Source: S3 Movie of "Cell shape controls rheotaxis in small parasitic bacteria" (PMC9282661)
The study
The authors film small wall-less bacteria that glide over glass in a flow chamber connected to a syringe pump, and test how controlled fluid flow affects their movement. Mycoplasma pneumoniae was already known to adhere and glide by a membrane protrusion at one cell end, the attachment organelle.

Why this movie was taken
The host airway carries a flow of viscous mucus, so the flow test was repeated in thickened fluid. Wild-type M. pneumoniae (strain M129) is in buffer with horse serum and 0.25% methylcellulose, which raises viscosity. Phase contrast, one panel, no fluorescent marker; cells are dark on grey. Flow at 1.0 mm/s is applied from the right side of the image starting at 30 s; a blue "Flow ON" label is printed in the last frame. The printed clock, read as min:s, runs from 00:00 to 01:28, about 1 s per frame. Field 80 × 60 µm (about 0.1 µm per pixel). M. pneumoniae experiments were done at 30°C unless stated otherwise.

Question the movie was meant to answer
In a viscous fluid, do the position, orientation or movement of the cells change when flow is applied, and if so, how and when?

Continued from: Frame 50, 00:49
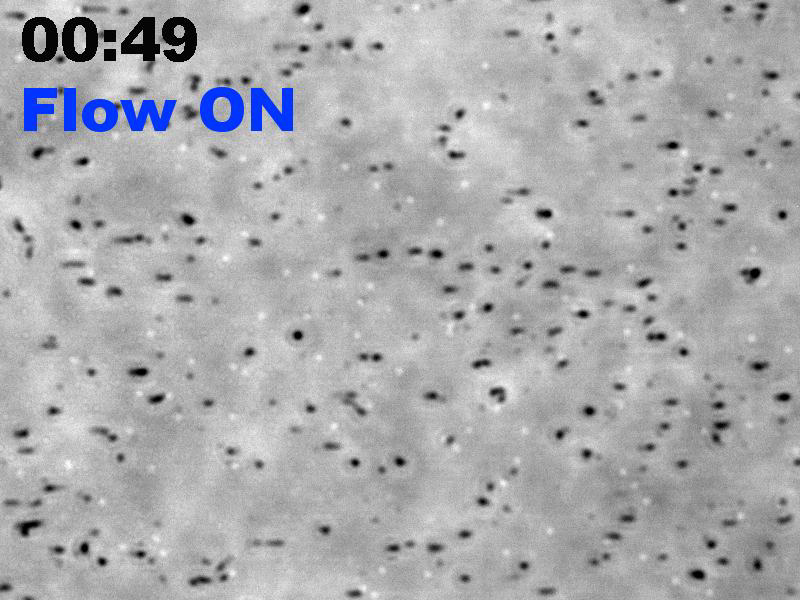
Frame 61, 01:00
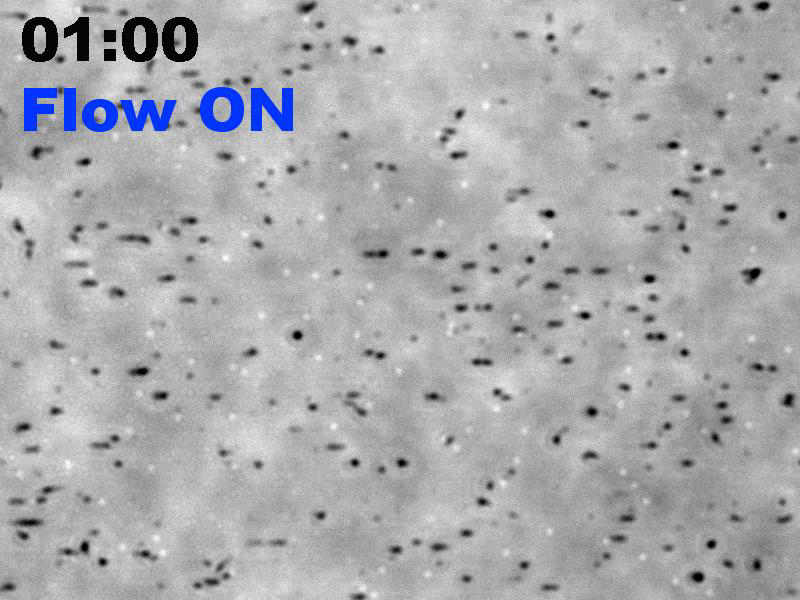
The flow-aligned cells keep creeping upstream, which strengthens the case that their motors step against drag. Several left and right of centre advance about 0.3–0.8 µm in 11 s, well below the roughly 0.3 µm/s of tracked pre-flow gliders. The round cell and others hold still, and a few shift downstream, so the image as a whole is not drifting. Since elongated cells advance along their long axes, their organelles probably point upstream, although the organelle itself remains unresolved.

Cell groups loosen without mass detachment. Left of centre, a dark body becomes two-lobed, bends, then separates by 01:00 into a flow-aligned cell and a smaller one downstream. Different grips or stepping rates probably let drag and motility pull neighbours apart. At the lower left, a clump gives way to a long, flow-aligned body beside a smaller cell. The hooked body below centre opens into two small cells, so it was probably a pair, not one curved cell as I implied.

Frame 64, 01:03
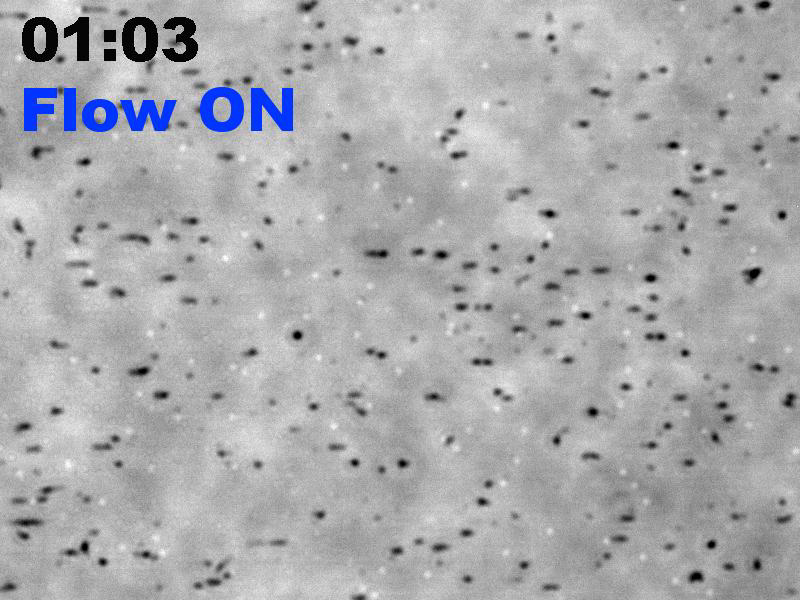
The flow-aligned cells keep inching upstream, so their motors are probably still stepping slowly against the drag. Over 3 s, several cells left, right and below centre move only about 0.1–0.3 µm, mostly toward the flow source. That is close to the limit of what can be read here, but the motionless round cell and many neighbours stay put, so a drift of the whole image is unlikely. The pace fits the earlier estimate of under 0.1 µm/s.

Posture barely changes: most elongated cells keep their long axes along the flow, while the steep pair near the left edge and the bent body above it remain as they were. Alignment therefore looks stable but incomplete, perhaps because some cells grip at more than one point.

Near the right edge, a compact dark body resolves into two lobes, probably touching neighbours starting to part. Below centre, a small faint cell beside two darker ones is no longer visible; detachment or focus loss could explain it, but there is no general loss of cells.

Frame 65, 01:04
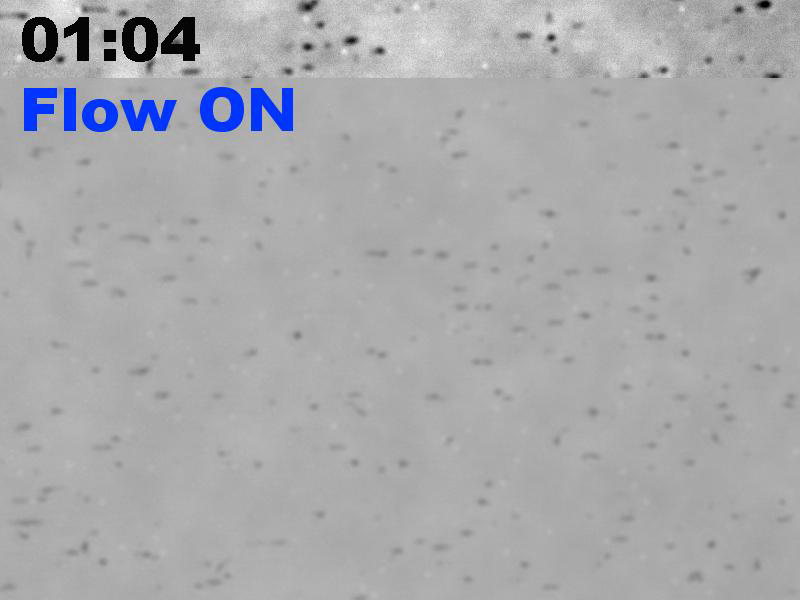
The bound cells keep their grip and posture through this second, about 34 s into the flow. The motionless round cell, the flow-aligned cells right of centre and the few steep or bent ones all lie where they were. The sudden paling is an image-contrast drop that spares the top strip, not lysis or lift-off, and the faintest cells that seem to vanish cannot be counted as detached.

With less saturation, the bulky dark body near the right edge looks irregular and branched, which suggests a small cluster held together under flow rather than one large cell. The two-lobed body below it, at the edge, parts a little further, its lobes now about 0.8 µm apart against a little under 0.7 µm a second earlier, so these are probably two cells gliding off each other across the flow.

At under 0.1 µm/s, upstream creep would amount to about a pixel, so this interval cannot test it. It shows only that adhesion still resists the steady drag.

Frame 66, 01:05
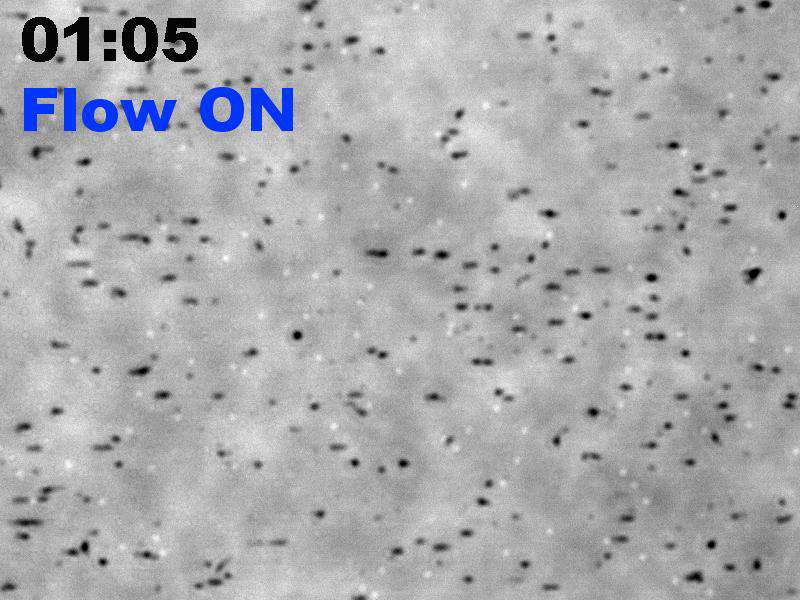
The bound cells keep their places and posture for another second, about 35 s into the flow, so adhesion still resists the drag. With contrast restored, small faint cells that had seemed to vanish at 01:04 are back among their neighbours, which supports reading that paling as an image effect rather than detachment.

Most elongated cells right of centre still lie along the flow, the touching pair there remains together, and the round cell has not moved. A small oblique minority persists. The bulky body near the right edge again looks dark and irregular, consistent with a small cluster holding on. The two-lobed body below it is now clearly two cells, about 0.85 µm apart across the flow with a paler gap between them, so contacts still part sideways even though the drag runs along the flow; motors with slightly different headings would do this.

One cell tapers into a paler downstream extension, as a trailing body would, while another has a pale extension or neighbour obliquely upstream, so polarity remains unresolved. Slow upstream creep cannot be tested over one second.

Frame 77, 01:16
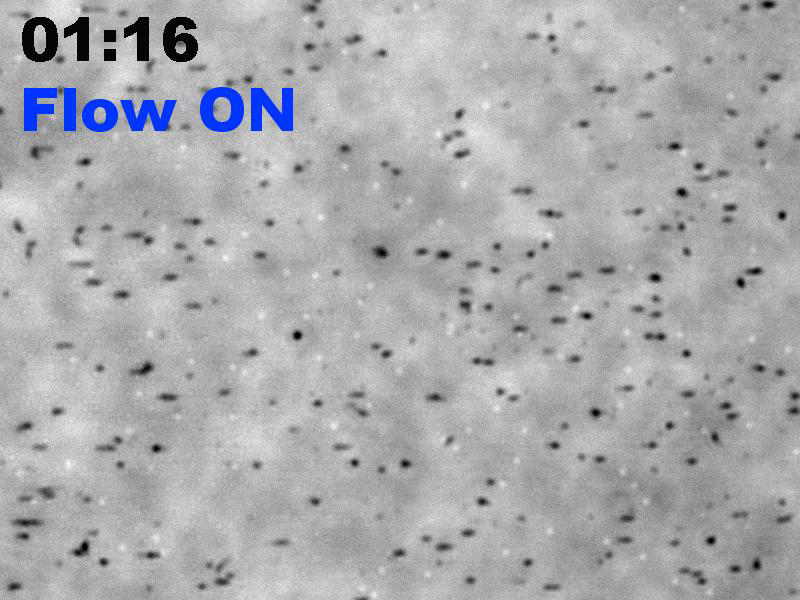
The aligned cells keep creeping upstream about 46 s into the flow, which is best explained by slow motor stepping against drag. About a third of the cells gain roughly 0.3–0.7 µm in 11 s, or 0.03–0.06 µm per second, hardly any shift downstream, and many, like the round cell, stay fixed. A few compact cells instead move mostly across the flow.

Alignment is being held rather than spreading: more than nine in ten clearly elongated cells lie near the flow axis throughout. Above the round cell, one that had tipped steep by 01:05 is back along the flow by 01:07, as expected if drag returns a rear that swings about its anchored front.

The grip can still fail singly. At the lower left, a faint cell vanishes from its place after 01:07, and by 01:08 an elongated body lies about 6 µm directly downstream of it, then darkens and stays. This is probably one cell that let go, was swept along and caught the glass again; since the body is darker, a new arrival remains possible.

Near the right edge, the bulky body opens by about 01:12 into a flow-aligned cell and a compact one downstream, supporting the cluster reading. Another dark clump at lower right loosens into small cells. Near the centre, an elongated body becomes compact, perhaps one member closing on another.

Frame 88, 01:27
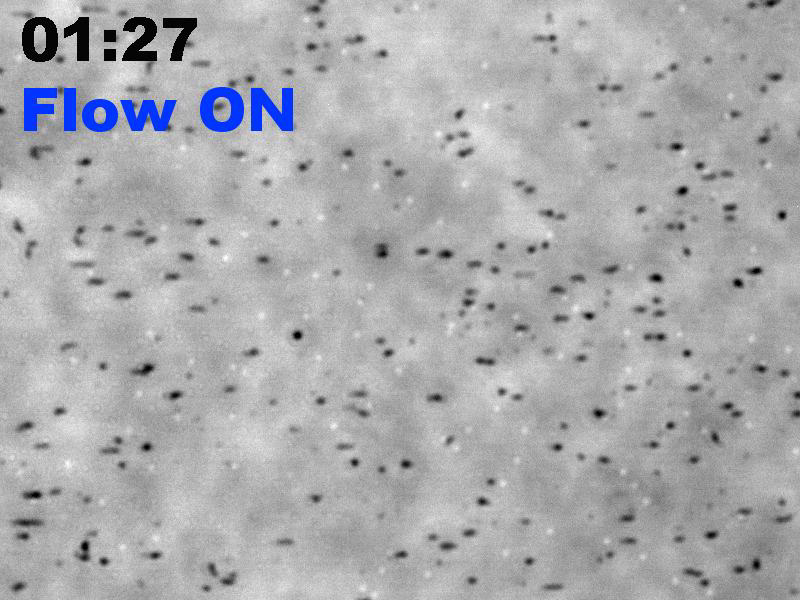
The bound cells are still stepping slowly upstream about 57 s into the flow, so thickened fluid has not stalled their motors. About a third gain roughly 0.3–0.6 µm in 11 s, one near 0.9 µm, while the round cell and many others stay fixed. A compact dark cell at lower left, the one that appeared at 01:08, instead slips downstream by about 0.8 µm, most of it within 2–3 s around 01:18, and then stops again. Such a short slide that ends by itself fits a few bonds giving way and new ones catching, rather than gliding.

Unequal headings and grips keep reshuffling neighbours. Left of centre, two cells gradually close into one compact body. A dark body near the centre becomes two lobes stacked across the flow by about 01:22, and above centre right a flow-aligned body opens into a slightly oblique pair. Some long bodies I counted as single aligned cells were therefore pairs.

Those pairs hardly change the picture: more than nine in ten clearly elongated bodies still lie within 30° of the flow axis, and there is no mass detachment. This fits a flexible rear trailing from an upstream attachment organelle, though that polarity remains inferred.

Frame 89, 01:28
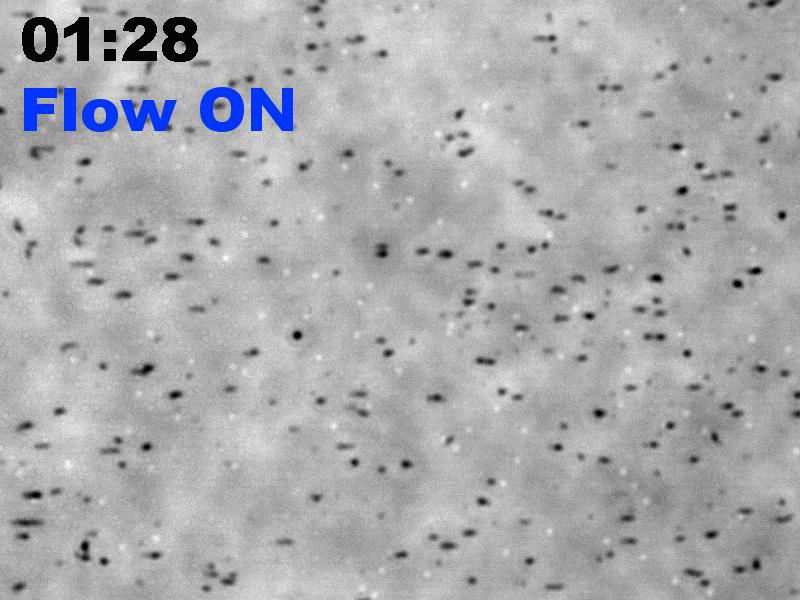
The bound cells hold their grip and posture through this last second, about 58 s into the flow, so adhesion still resists drag in the thickened fluid. The round cell has not moved, the two lobes near the centre stay stacked across the flow, and more than nine in ten clearly elongated cells still lie along it. In a small group at the bottom left of centre, a dark, oblique body becomes smaller and paler beside its neighbours; it may have pivoted or tilted, but one frame cannot establish that.

One second is too short to test the creep, but the movie as a whole shows wandering, often looping paths and mixed postures giving way to strong alignment and slow, mostly upstream movement, with nearly as many bound cells at the end as at the start. The simplest explanation is that drag swings each flexible rear downstream of its gripping organelle, leaving the motor to step against the flow. Organelle polarity was never resolved directly, and some apparent aligned cells were pairs.

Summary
Each *M. pneumoniae* cell probably grips serum sialoglycoproteins on the glass through its attachment organelle, whose adhesins bind, pull and release so that a flexible body trails behind. From 00:00 to 00:30, most cells glided on mixed headings, typically at about 0.13 µm/s and the fastest at 0.3–0.5 µm/s over short stretches, so the thickened fluid did not stall the motor. Many paths curved: about a quarter of steady gliders turned through more than 270°, and one returned to its start after a loop some 3 µm wide. Neighbours met and parted within seconds, and some cells came loose or failed to settle.

When flow began at 00:30, bound cells held on while blurred, unbound cells disappeared. Partial alignment appeared by 00:32, focus was lost at 00:35–00:36, and from 00:37 most elongated cells lay along the flow. Until 01:28 many crept upstream, mostly at 0.03–0.06 µm/s, while a motionless round cell stayed nearly fixed. Drag probably swung each rear downstream of its anchored front, leaving the motor to step against the load.

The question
The movie answers it clearly for orientation and movement. Clearly elongated cells within 30° of the flow axis rise from a little over a third before flow, to just over half at 00:32–00:34, nearly four fifths at 00:37 and more than nine tenths from 00:46. Movement changes from wandering and looping to slow, mostly upstream creep: between 01:03 and 01:28 more than half of the tracked cells gain over 0.3 µm toward the flow source, the fastest about 1.4 µm, and almost none go downstream. Typical speed falls about fivefold. Position changes only gradually, and the number of bound cells hardly drops. A few cells stay oblique or bent, and many stay still.

Turning begins by about 00:32, but the largest gain is hidden by the focus loss, and part of the later rise may reflect sharper focus. The organelle's upstream position is inferred.

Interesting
1. Flow slows these cells much more than it does in the companion movie of the same strain at the same flow speed without the viscosity treatment. There cells also align and move upstream, but typical speed hardly changes, and movers still advance at about 0.16 µm/s. Drag from the thick fluid probably loads the motor; other work puts this strain's stall force near 24 pN and finds shorter steps under load (PMC8498583). Confidence is moderate. Following the same cells through stepped flow speeds, then flow off, would give a load–speed curve.

2. Gliders loop in both directions before flow, and flow replaces looping with one heading. In the thinner fluid nearly half of the movers turn past 270° before flow and almost none after. A fixed asymmetry of the organelle may steer each cell, with drag on its rear overriding it. Confidence is high for the loops, low for the cause; here slow movers travel too short a path to test curvature. Organelle labelling, with flow off again, would show whether each cell resumes its own turning sense.

3. Grip fails in single cells without a general loss. At 01:08 a cell appears about 6 µm downstream of one that has just vanished, and around 01:18 it slips about 0.8 µm more and stops. Release and recapture would explain both, but a separate arrival is possible for the first. Confidence is high for the slip and low for identity. Faster imaging with P1-blocking antibody or free sialyllactose could show how many bonds hold a cell.

